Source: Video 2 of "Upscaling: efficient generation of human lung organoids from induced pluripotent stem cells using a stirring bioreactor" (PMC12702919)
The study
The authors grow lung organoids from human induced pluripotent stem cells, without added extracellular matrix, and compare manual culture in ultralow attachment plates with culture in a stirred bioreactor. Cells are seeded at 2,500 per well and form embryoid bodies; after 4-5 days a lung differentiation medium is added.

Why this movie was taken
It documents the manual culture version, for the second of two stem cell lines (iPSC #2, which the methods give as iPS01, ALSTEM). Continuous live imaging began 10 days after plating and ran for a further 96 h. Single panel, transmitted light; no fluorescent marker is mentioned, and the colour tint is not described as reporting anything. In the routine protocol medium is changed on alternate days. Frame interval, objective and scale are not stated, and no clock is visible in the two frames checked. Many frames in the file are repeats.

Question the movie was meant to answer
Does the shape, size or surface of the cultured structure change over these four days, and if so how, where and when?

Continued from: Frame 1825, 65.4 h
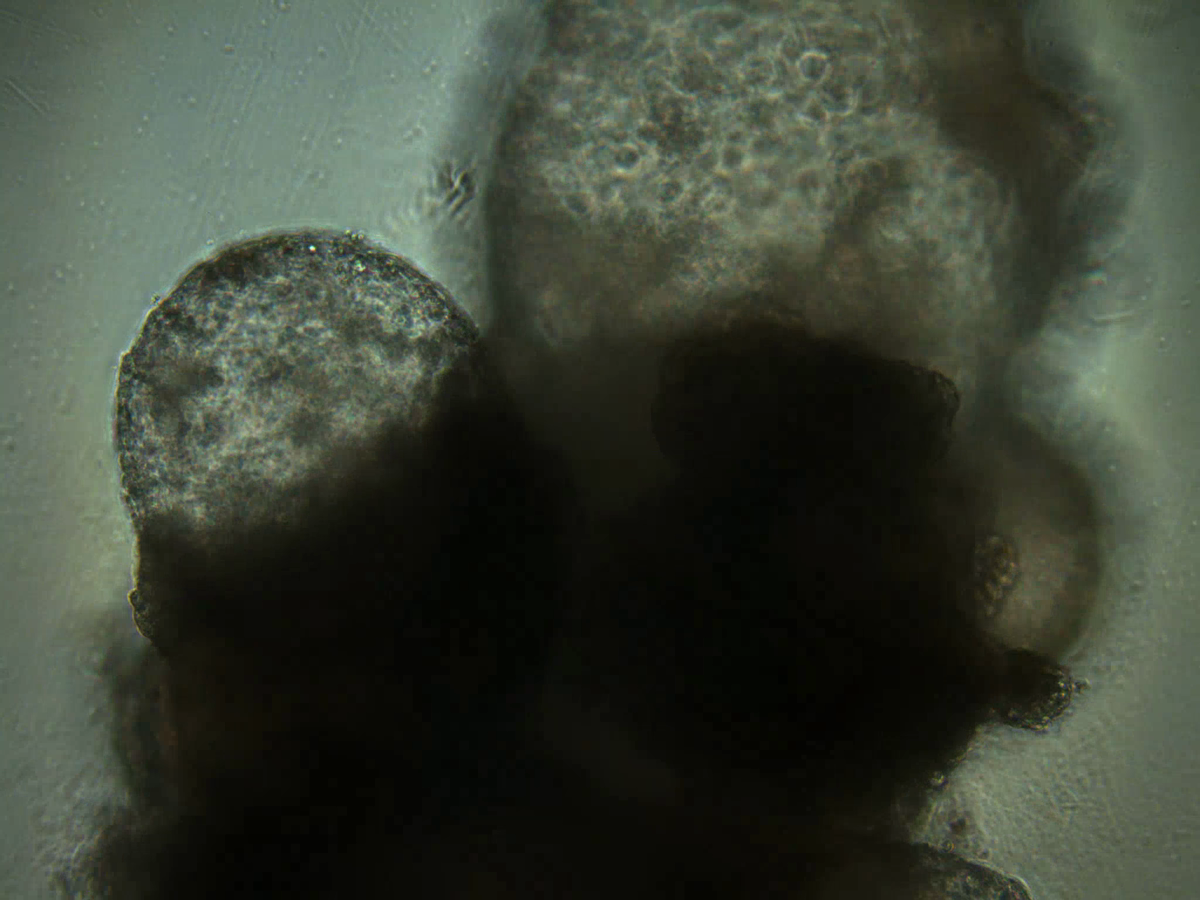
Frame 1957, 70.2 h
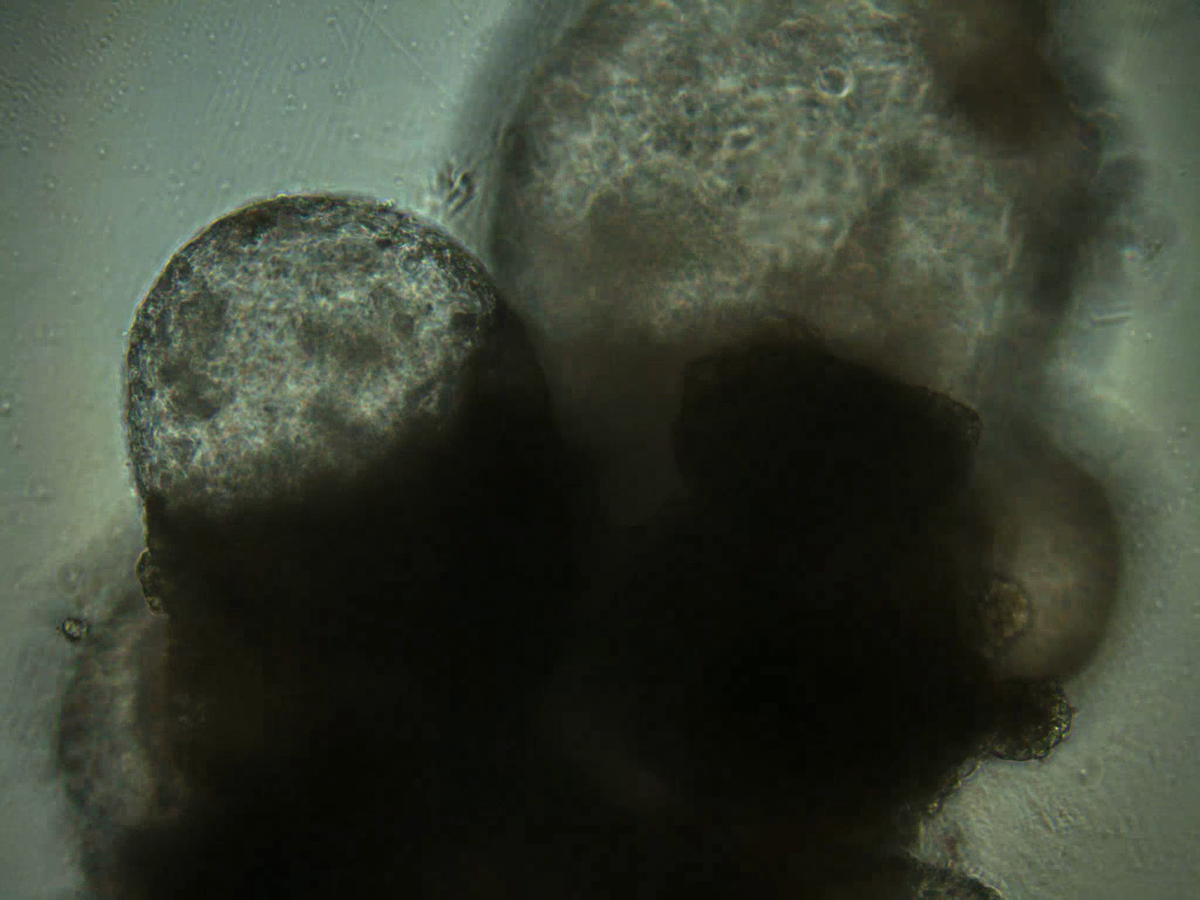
The organoid is now mostly turning as one body, while a fourth pale swelling emerges. The smaller lobe moves forward, the cyst-like swelling, knob and larger lobe's outer flank move back, the far dome moves away from the cleft, and the base tissue moves the other way. This fits slow rotation within the image plane. The smaller dome hardly enlarges, so its earlier advance, and the opposed core retreat I credited to inflation at 42.4 h, may also be partly rotation.

Rotation explains less of the change behind the smaller lobe. From about 67 h a rounded, mottled, translucent bulge pushes out near the withdrawn flank bud, much farther than its neighbours move. It could be that bud refilling, probably by fluid secretion, or another face tilting into view.

The knob's ragged tip shortens and rounds, perhaps by shedding or compaction. The smaller dome's internal dark patches coarsen, suggesting cell rearrangement or folding. A loose clump, probably shed cells, appears beside the new bulge.

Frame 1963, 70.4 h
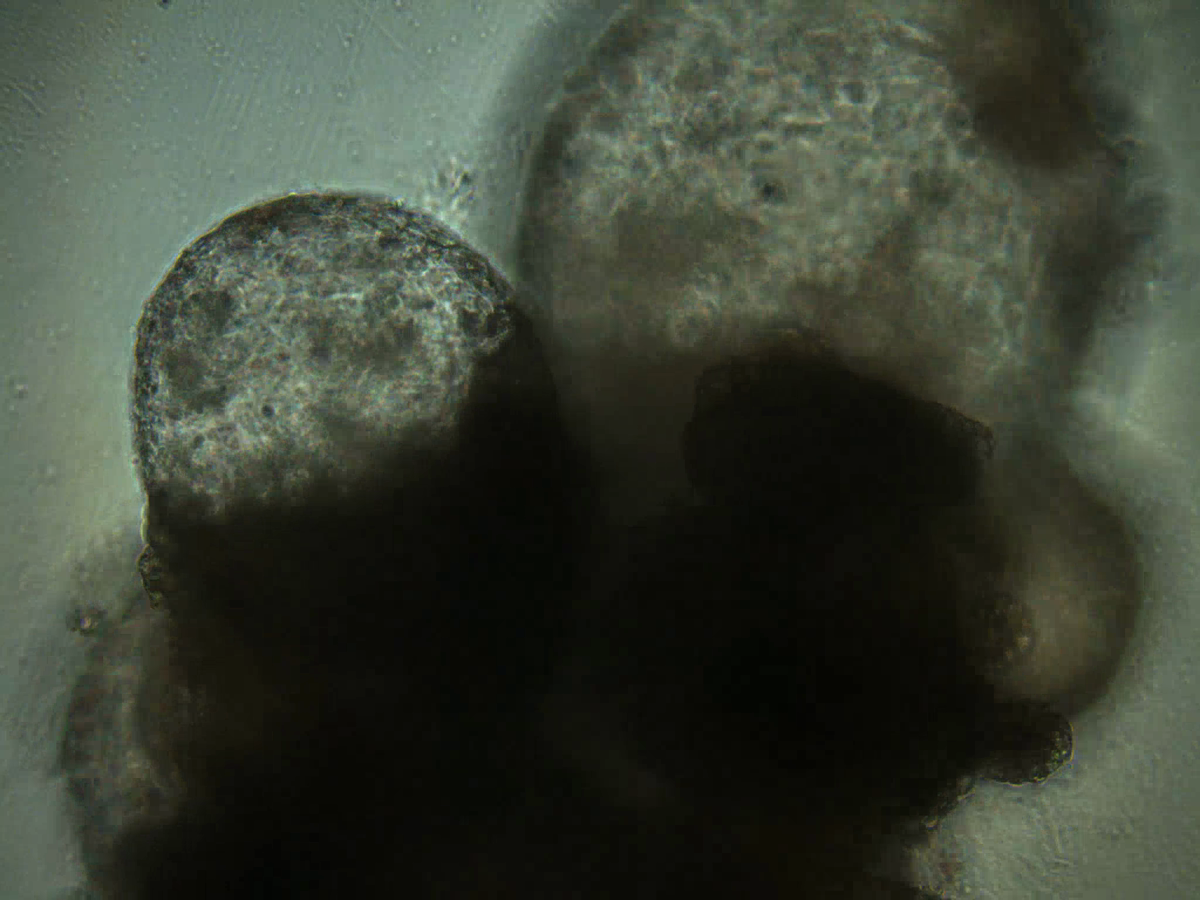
The organoid turns abruptly as one body, and no new growth is evident. Between two successive images about 20 minutes apart the far dome swings toward the larger lobe's outer side, the cyst-like swelling, core tip and knob drop back, and the clump beside the rear bulge moves slightly forward. Marks on the plate stay put, and the shifts grow with distance from the rear bulge, as expected if the mass pivots near there. The step continues the rotation of the last few hours but is several times larger than in the preceding images, so a nudge from the medium or a slip of a poorly anchored mass is more likely than active contraction. How fast the mass moved within the gap is unknown.

Some tilt accompanies the turn: the knob's ragged tip looks rounder and partly tucked away, and the cell cluster on the cyst-like swelling blurs. The knob rounding I linked to shedding or compaction may therefore be partly a change of view. Both large domes keep their size and texture, so their walls show no sign of rupture or fluid loss.

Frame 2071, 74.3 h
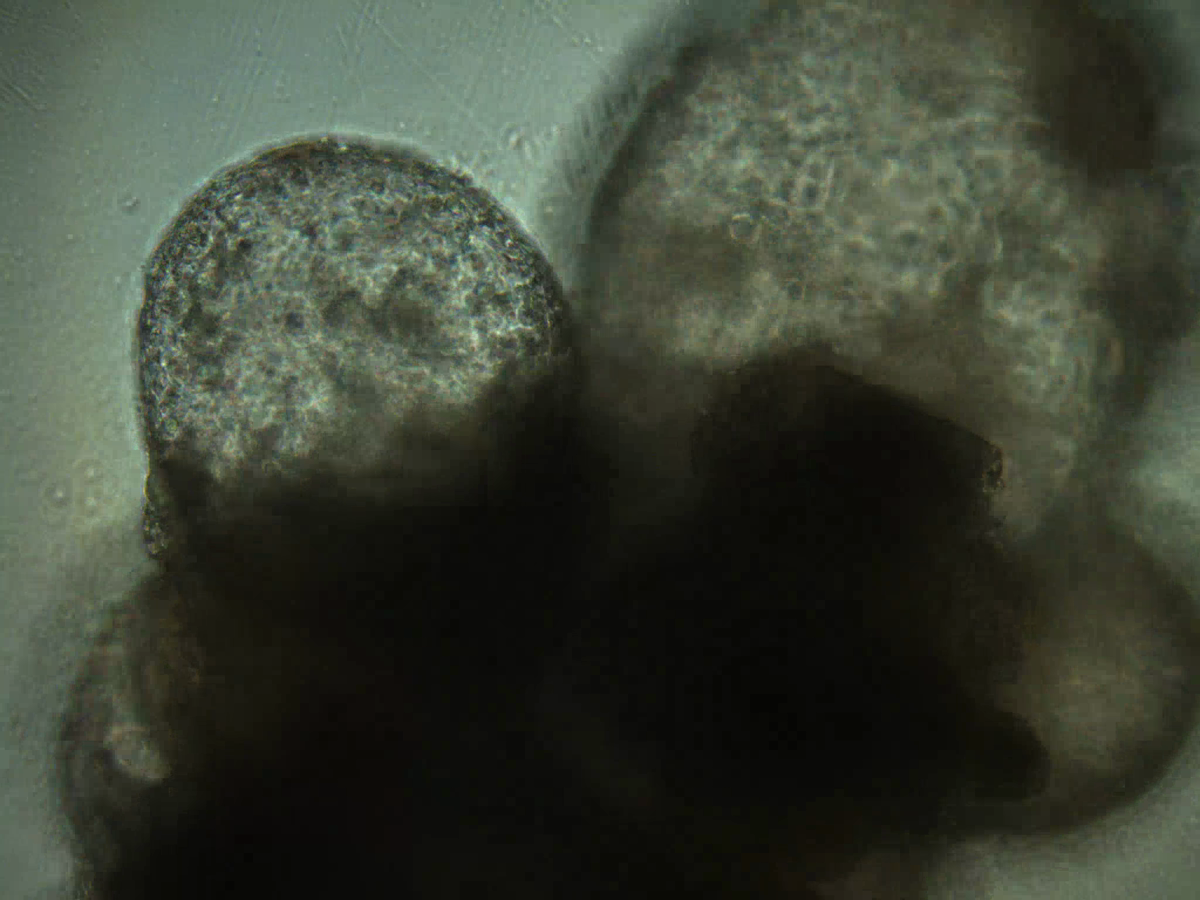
The organoid resumes inflating, and in the last 40 minutes it also shifts abruptly. The smaller lobe's dome widens steadily by about a tenth, faster than turning alone would readily explain. Its pale zone spreads into the formerly dark cleft-side flank, so tissue there is probably thinning as fluid enters, though surface growth could contribute. Many small rounded outlines become clearer across this dome, resembling the cobblestone pattern on the largest dome, while its outer dark patches fade. The coarsening I noted earlier was therefore not lasting.

The cyst-like swelling grows slowly until about 73.6 h, then appears to expand suddenly and extends past the knob. The largest dome swings away from the cleft and the round cell beside the rear bulge vanishes in that same step, so tilting or disturbed medium probably explains much of the jump. The knob's granular tip blurs into a smooth silhouette, consistent with tilt. A small bright rounded area also appears in the rear bulge, perhaps a vesicle newly in view. No dome visibly collapses.

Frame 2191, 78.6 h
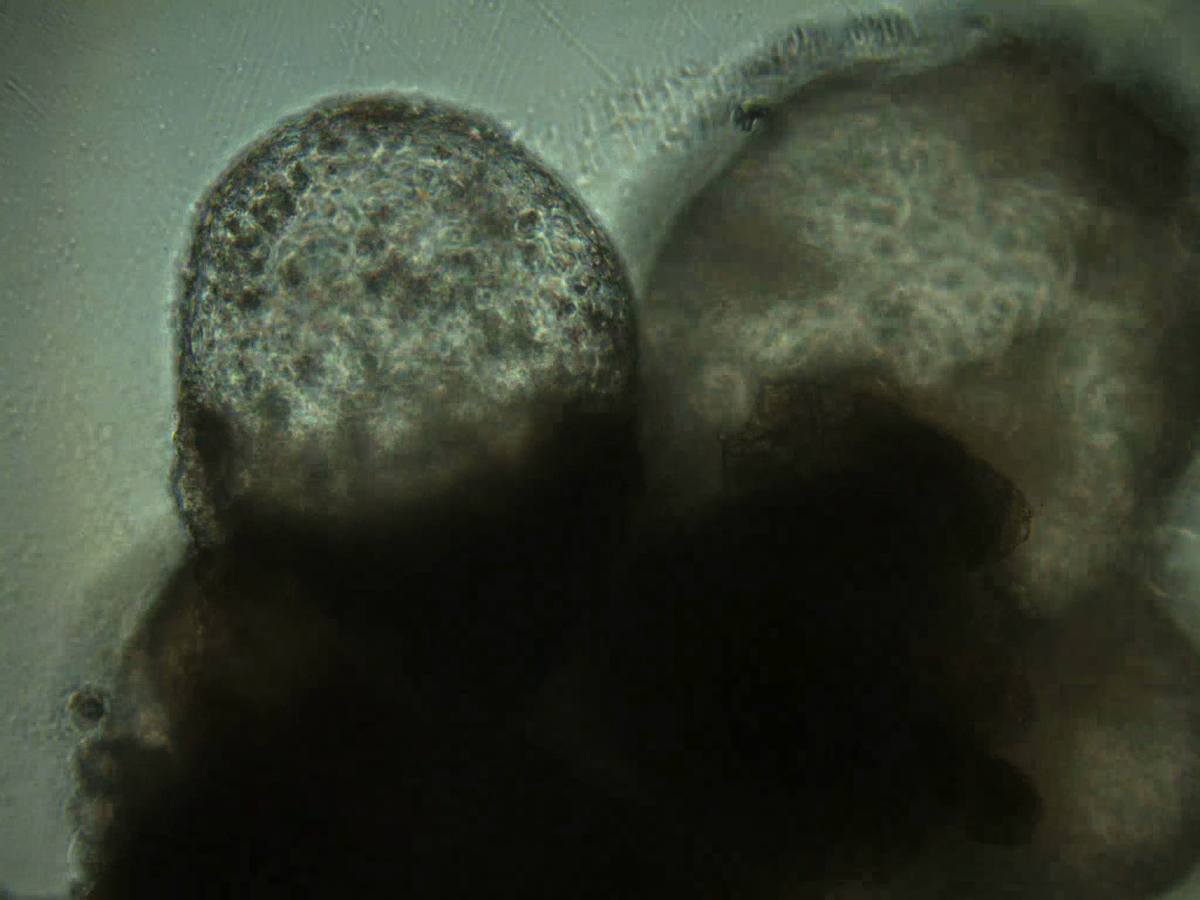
The organoid keeps turning slowly as one body while the smaller lobe's dome continues to inflate. This dome moves forward and toward the cleft, whereas the core tip and knob drop back and the rear bulge is drawn inward, continuing the earlier rotation with some sideways shift. The dome also widens by about 5%, and from about 76.4 h a paler, probably thinner band replaces dark tissue at its base. Fluid entry and stretching of its wall would explain both, with tilt contributing.

The largest dome does not share this gain. Its front margin comes back into view and, after 75.7 h, lies nearer the core tip, while its clear cobblestone area shrinks within a darker border. Foreshortening is likely, but slight fluid loss is possible; no rupture shows.

The rear bulge loses its smooth outline as it withdraws, leaving a round, probably shed cell and darker lumps at its edge, so its earlier swelling did not simply persist. A dark clump also appears at the largest dome's margin.

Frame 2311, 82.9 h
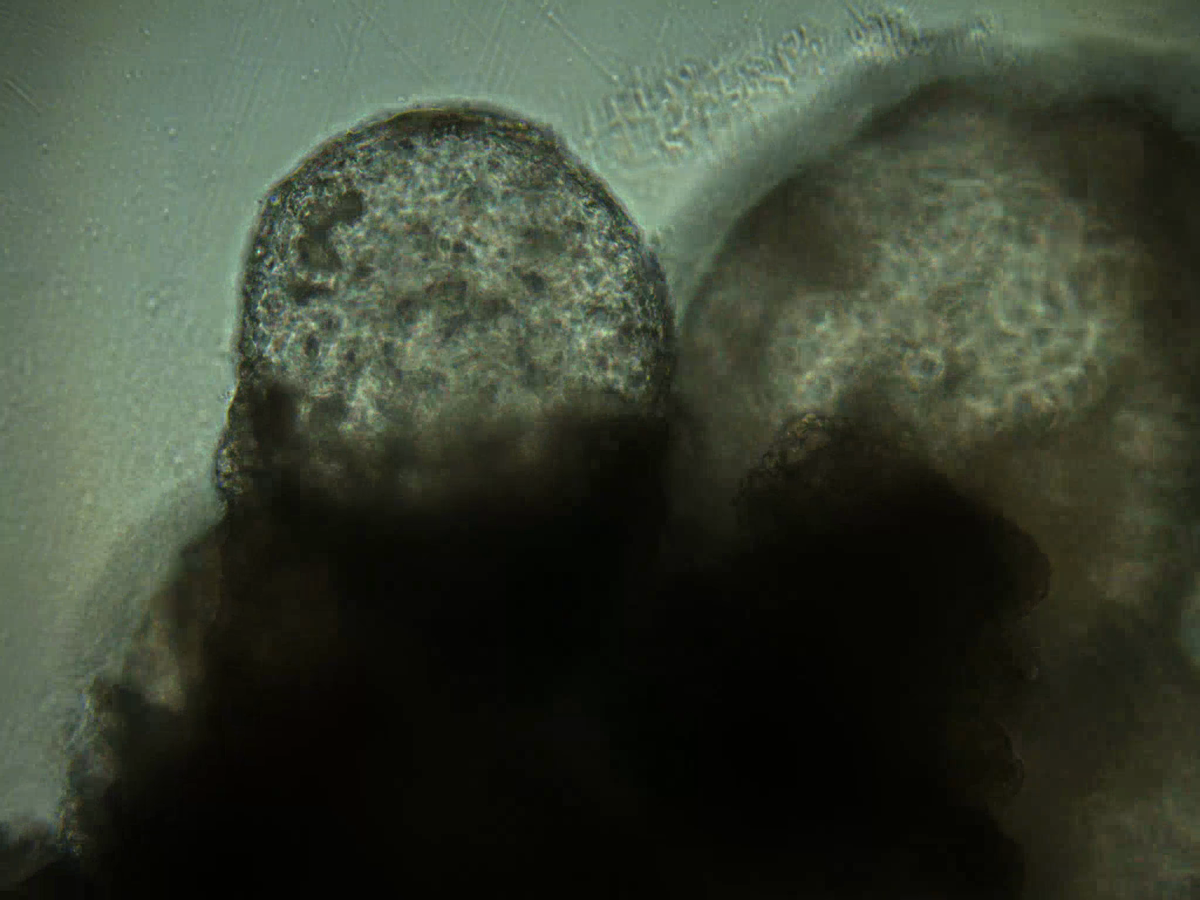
The smaller lobe's dome partly deflates, then starts to refill. At about 80.7 h, between two successive images some 20 minutes apart, it loses nearly a tenth of its width and its tip drops toward its base, while the flank notch at that base retreats far less than the tip. Shrinkage in both directions above the base fits fluid escaping through a brief leak better than tilt alone. Most of the lost width is back by the end; the tip recovers too, but more than half of that comes from the base moving forward, so the dome itself refills mainly sideways, as renewed secretion could do. Human blastocysts also shrink spontaneously and then usually re-expand (PMC10546075). The event repeats the collapse at 43.1 h, which strengthens the case for fluid loss in both, though no breach or jet is seen and disturbed medium could contribute.

The core also drops back slightly in that step, so the mass moved too. The largest dome does not visibly collapse, so the two domes probably hold separate fluid spaces. Across the smaller dome, dark patches gather into fewer, larger ones near its outer flank, perhaps crowded or folded wall cells. The rear bulge withdraws further into a ragged edge, and its round cell is gone by the end.

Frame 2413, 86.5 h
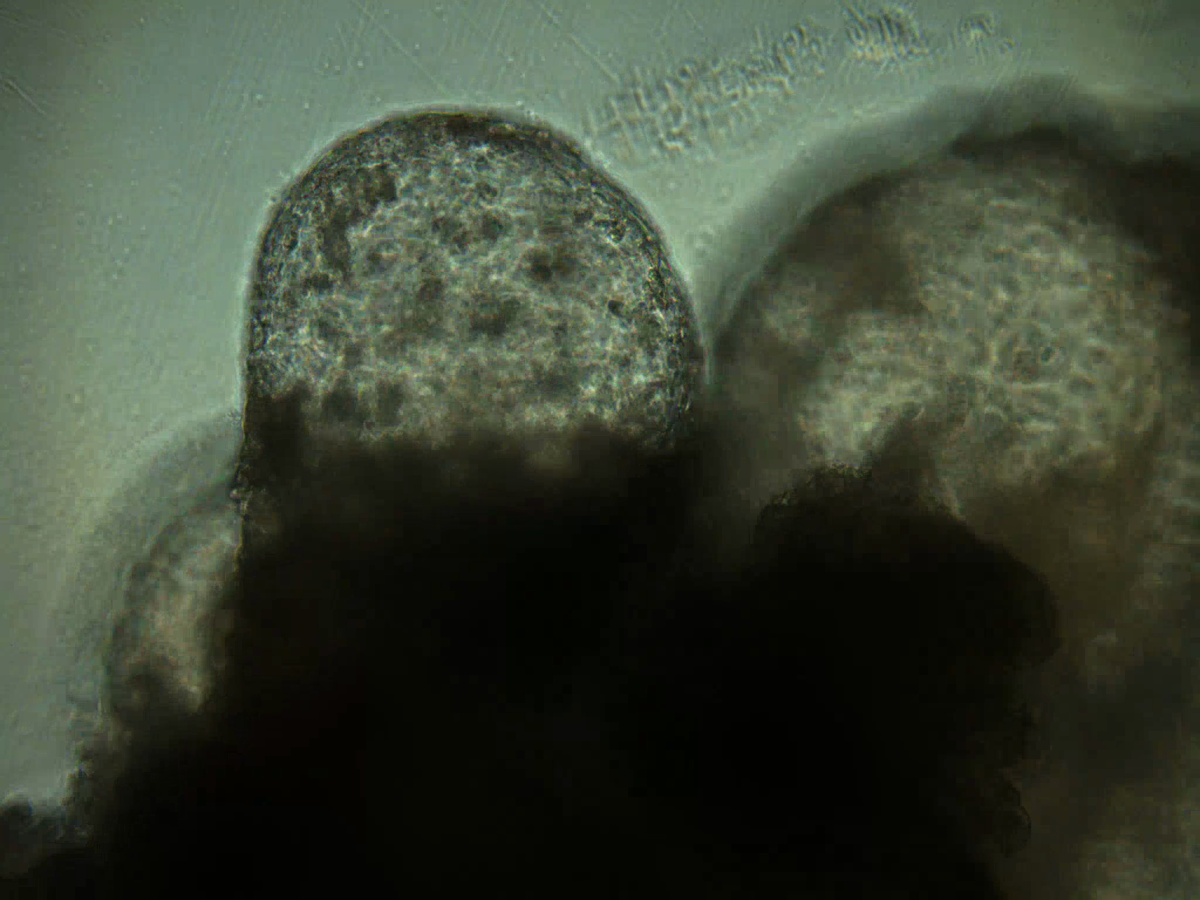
The smaller lobe's dome continues to refill while the organoid keeps turning. The dome recovers roughly 5% in width, mostly by bulging into the cleft, but its tip drops back slightly, so the regain is sideways and not in height. Renewed secretion into a closed space would explain this, with tilt altering the profile. The core tip and knob retreat mostly between about 83.3 and 84.7 h and only slowly afterwards, and the largest dome's front margin draws back too.

Behind the smaller lobe, a smooth, pale-centred bulge emerges from about 84 h, so the ragged withdrawal I noted there did not mean permanent loss. The turn would carry this flank forward, but its paler, rounder interior suggests refilling or a different face tilting into view.

A pale rounded patch opens in the largest dome's dark cleft-side wall, perhaps local thinning. A small clump, probably shed cells, appears at the cleft mouth around 83.5 h and has gone by 84.7 h, consistent with drifting away.

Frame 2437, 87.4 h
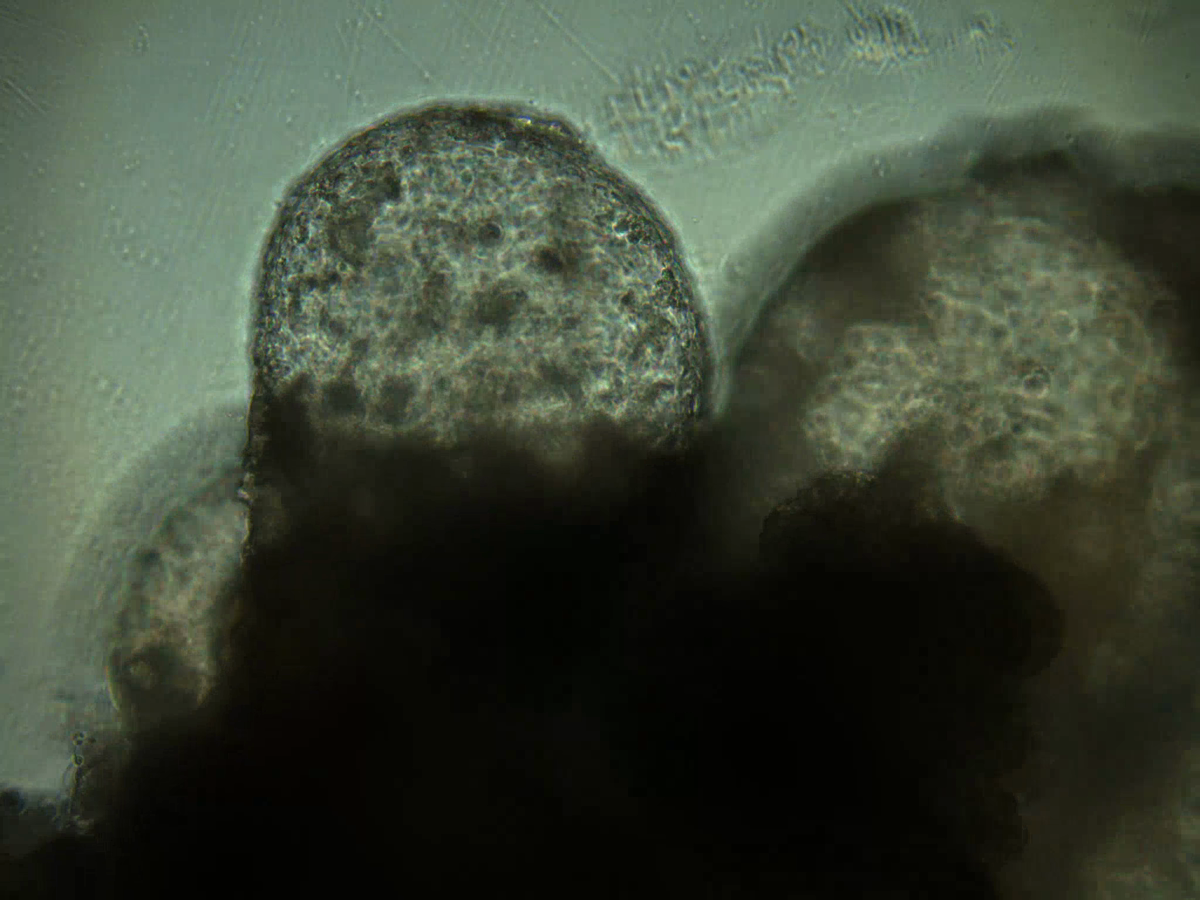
The largest dome draws back toward the core, probably by partial fluid loss combined with tilt. Its front margin retreats by a similar amount in each of the two new images of this interval, while the core tip hardly moves. Surface features near the margin drop further than those beside the core, so the wall is being shortened in projection; a simple in-plane turn would not do this. The cobblestone outlines sharpen and a ring-like body appears among them, perhaps a vesicle or rounded cell, which also fits the wall tilting into focus. The pale patch in its cleft-side wall fades, so the thinning I suggested there was not lasting.

The smaller dome instead moves slightly forward and toward the cleft with little widening, so its refilling has nearly paused. A small ledge forms beside its tip, perhaps a wall fold or loosening cells. The rear bulge becomes more mottled, with a dark lump at its base and small round cells, probably shed, below it.

